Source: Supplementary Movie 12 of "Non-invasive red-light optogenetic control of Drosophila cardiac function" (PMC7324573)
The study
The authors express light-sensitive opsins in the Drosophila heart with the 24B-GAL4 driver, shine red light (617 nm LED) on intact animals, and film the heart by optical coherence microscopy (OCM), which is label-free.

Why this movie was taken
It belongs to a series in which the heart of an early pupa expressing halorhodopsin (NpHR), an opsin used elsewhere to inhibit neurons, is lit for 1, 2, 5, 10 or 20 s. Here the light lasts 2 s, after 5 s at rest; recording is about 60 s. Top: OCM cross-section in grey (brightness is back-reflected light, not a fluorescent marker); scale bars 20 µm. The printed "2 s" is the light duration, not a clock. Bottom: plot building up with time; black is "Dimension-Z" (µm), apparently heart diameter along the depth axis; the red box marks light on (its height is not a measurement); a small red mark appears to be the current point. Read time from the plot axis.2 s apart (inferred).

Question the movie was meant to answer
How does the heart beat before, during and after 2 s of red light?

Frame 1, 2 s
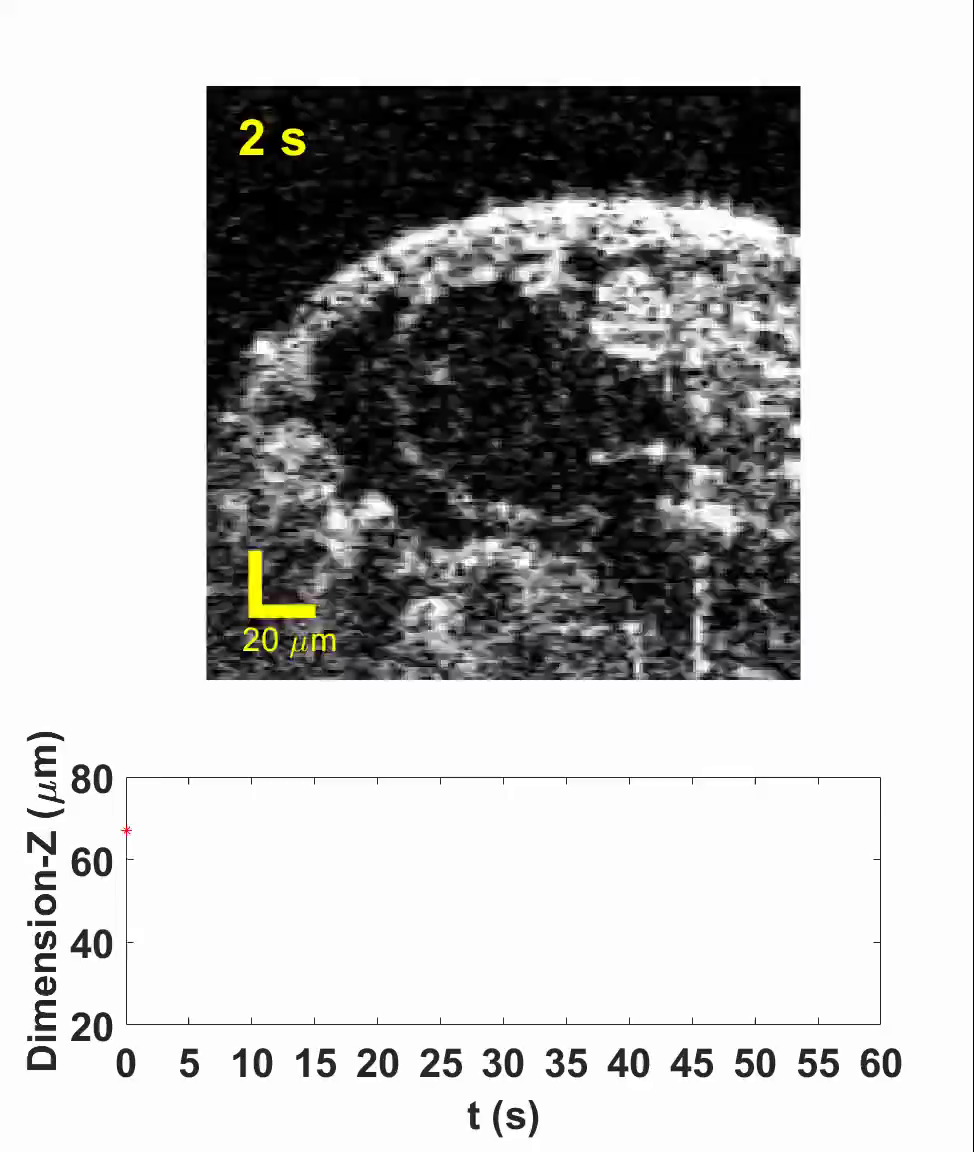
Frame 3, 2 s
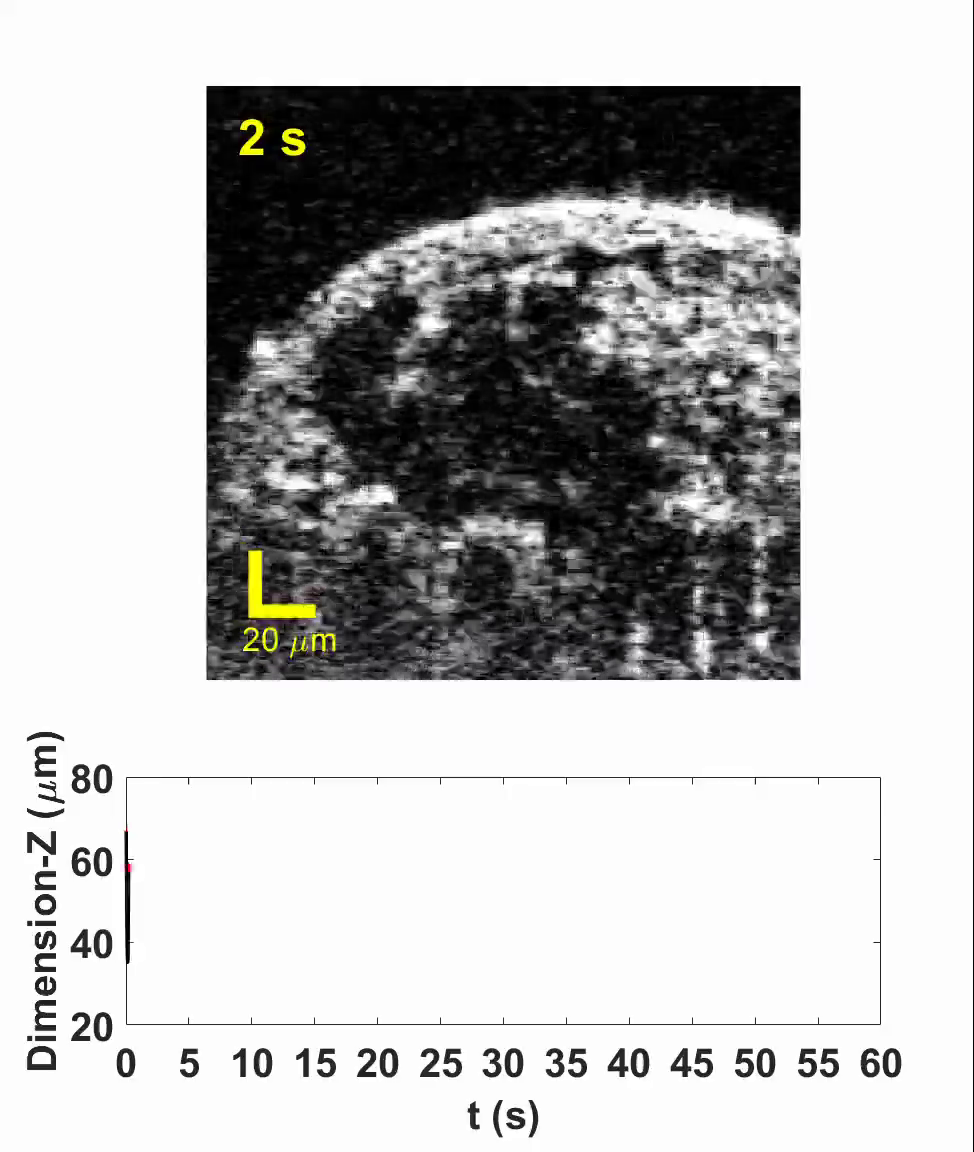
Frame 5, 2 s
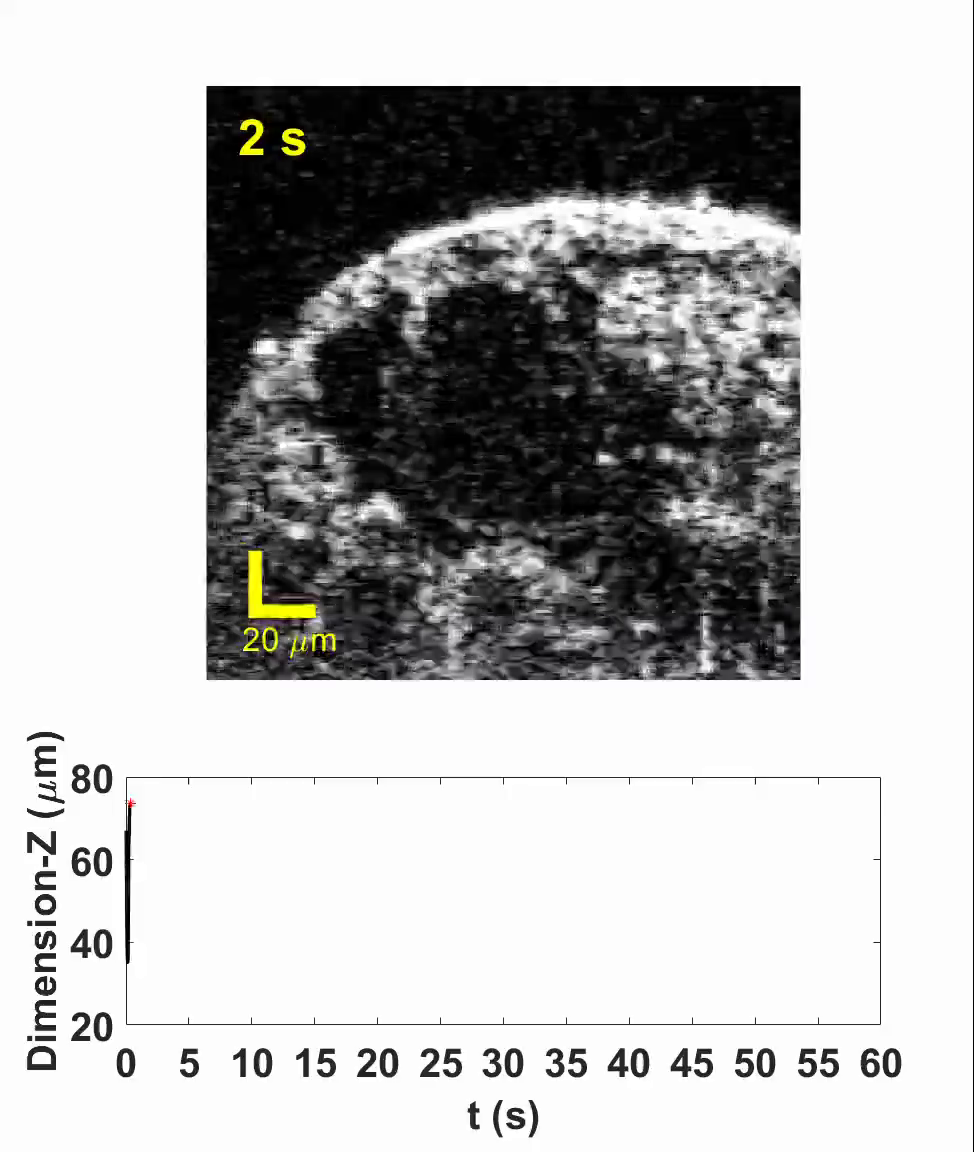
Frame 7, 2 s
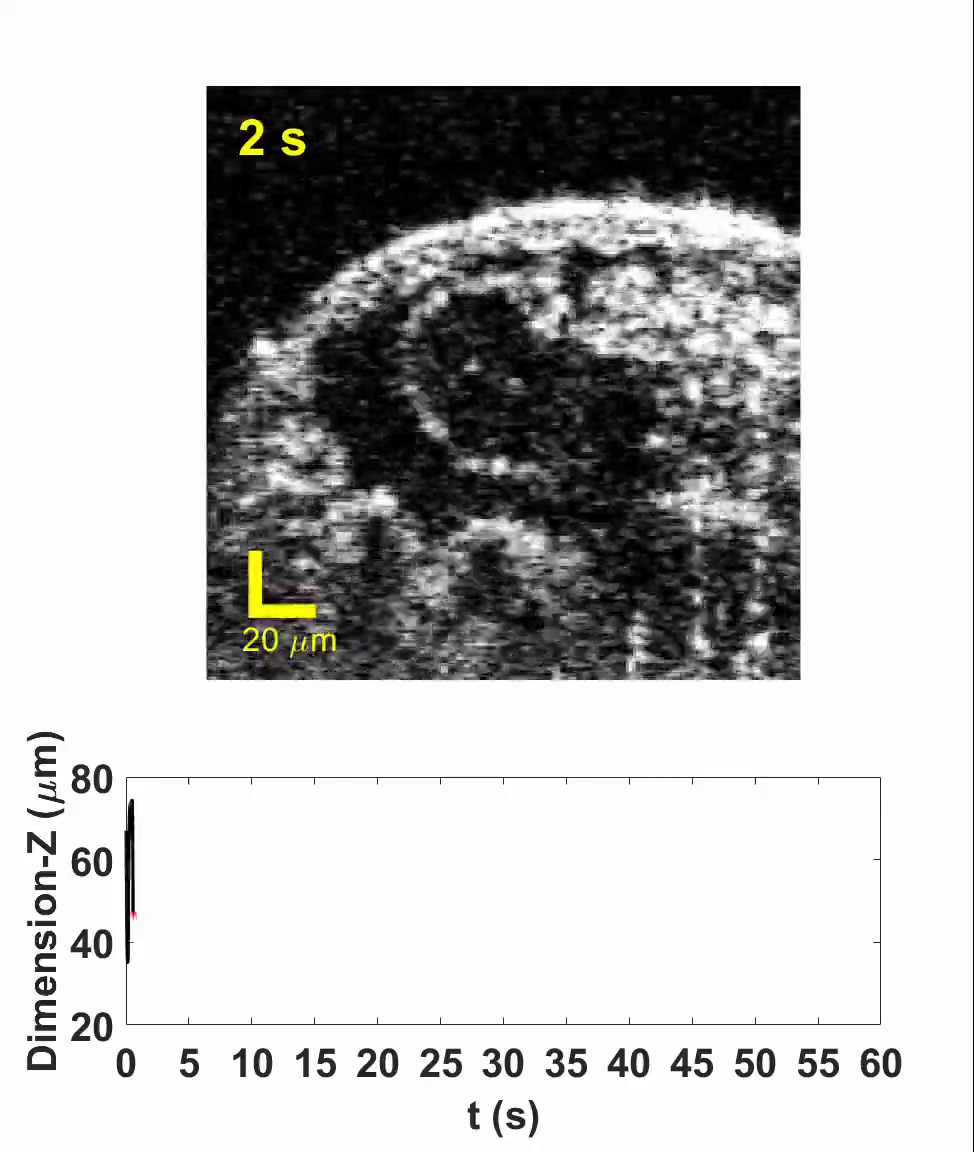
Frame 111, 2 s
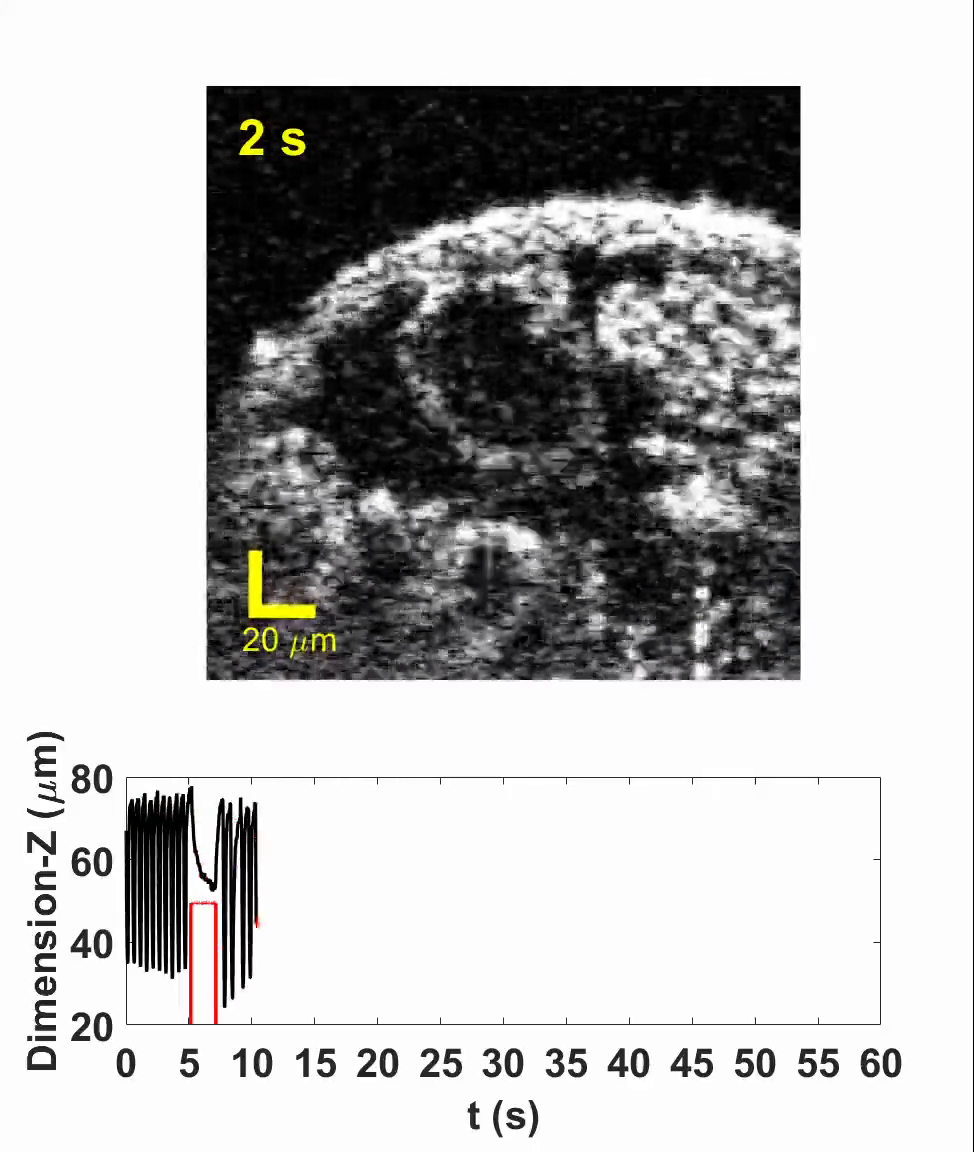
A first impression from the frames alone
The heart reopens fully before its first beat after the light. Seen: at light-off depth climbs from about 53 to about 74 µm before falling to about 24 µm in the first beat, about 0.7 s after light-off. Re-expansion precedes any contraction on the trace, so elastic recoil from a beat cannot drive it. Inference: tension in an outward-pulling element returns faster than the pacemaker fires, giving two recovery times for two muscle sets. A rapid loss of residual cardiomyocyte tone could look the same.

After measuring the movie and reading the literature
Light-stopped fly heart reopens before beating again
In five recordings, apparently of one young fly pupa, a heart stopped by red light widened again (within 0.1-0.4 s) at light-off and only then made its first beat, possibly because muscle outside the heart wall regained its pull, which was not tested.

The cause is untested: no recording separates heart muscle from the muscles around it, and the five recovery movies are apparently one animal. What is seen is an order of events.

A heart whose muscle is silenced should sit wide open. In this pupa it does not. During 2 s of light the tube sinks from about 76 to 53-55 µm deep. At light-off it widens to 74.7 µm and contracts about 0.56 s after the widening began. Raw cross-sections agree: the lifted ventral wall moves down with no contracted ring until frame 85.

The order holds in 5 of 5 recovery movies, with leads of 0.16, 0.56, 0.64, 0.56 and 0.48 s for 1 to 20 s of light. Full reopening holds in only 2 of 5. In the 10 and 20 s movies light arrived around a contraction, so the tube relaxed part way instead of sinking. In Movie 9 short pulses show no sinking, and only 4 of 5 light-offs are followed by a small rise of 3-5 µm. The printed light marker lags the reopening by up to 0.36 s in long pulses, probably a time-scale mismatch (inference).

The shape offers a clue. The tube flattens, and a dark gap opens under it, so organs are not pressing it shut; fat body and deep tissue shift too. The same driver and opsin stock hyperpolarise larval body-wall muscle, and hearts can collapse when alary muscles are cut or detached. The best account, at 0.45, is that muscle outside the wall normally holds the lumen open, lets go in light, and pulls again before the first beat. Alary muscle itself is never seen and may be merely elastic.

The main rival is that another heart segment contracts first and fills this section. The short leads in Movie 9 and the 1 s movie suit it; the longer leads in the other four do not. One cross-section cannot exclude it. Residual cardiac tone is less likely, since the pump should remove tone during light.

The first reader's two recovery times cannot be tested from this series: reopening time and delay tend to rise together, largely because the beat interrupts the 1 s case.

The paper plots the wall movement in Fig. 5a, but I found no description of it; the text measures heart rate. Six searches found no report. A decisive test would silence heart-only and outside-muscle sets separately while imaging two sections of the heart.

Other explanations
1. Another heart segment contracts first and fills the imaged section (about 0.25). For: single cross-section; a sharp upward peak ends normal diastole in Movie 9; leads there and in the 1 s movie are short (about 0.1-0.16 s). Against: lead 0.48-0.64 s in 4 of 5 recovery movies. Untested.
2. Whole-abdomen pressure or posture change from body-wall muscle, heart following passively (about 0.15; overlaps the main account). For: fat body and deep tissue move. Against: in the 20 s movie the ventral wall has largely returned while the fat body is still displaced (frames 267-269).
3. Loss of residual cardiomyocyte tone (about 0.1). Against: NpHR should remove tone in light, not at its end; flattening with a gap does not look like ring contraction. Not excluded.
4. Plot or tracking artefact: rejected for the order, since the wall movement is in the raw images; the light-marker timing error is real.

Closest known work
Nearest opened: PMC6789470 (passages). Same: 24B-Gal4 and NpHR stock 41752, light stops the larval heart and hyperpolarises body-wall and cardiac muscle. Differs: in the passages read, heart rate and membrane potential, no lumen size.
PMC10822924 (opened, passages): alary muscle review; cutting or detaching collapses the lumen; active or elastic role unresolved. No acute reversible silencing in the passages read.
PMC4068974, PMC5936059, PMC10710430 (not opened, search results only).
Left as new: the measured sequence of partial-to-full widening before the first beat after optogenetic arrest. Six searches of open titles and abstracts found no report; this is a limited search.

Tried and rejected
Pulse-length test: onset to 90% 0.08, 0.24, 0.32, 0.40, 0.32 s and onset to contraction 0.16, 0.56, 0.64, 0.56, 0.48 s for 1, 2, 5, 10, 20 s. The two tend to rise together, mainly because the beat cuts the rise short at 1 s; with apparently one animal and 0.08 s steps, this does not support independent recovery times, and it does not refute them. Timing from printed light-off dropped (rise precedes it in long pulses). The 10 µm first systole in the 1 s movie not used, possible tracking error. A check M-mode ran out of memory, redone in 26; per-frame tracking failed, replaced by digitising the final plot. My first draft said seven searches; it was six.

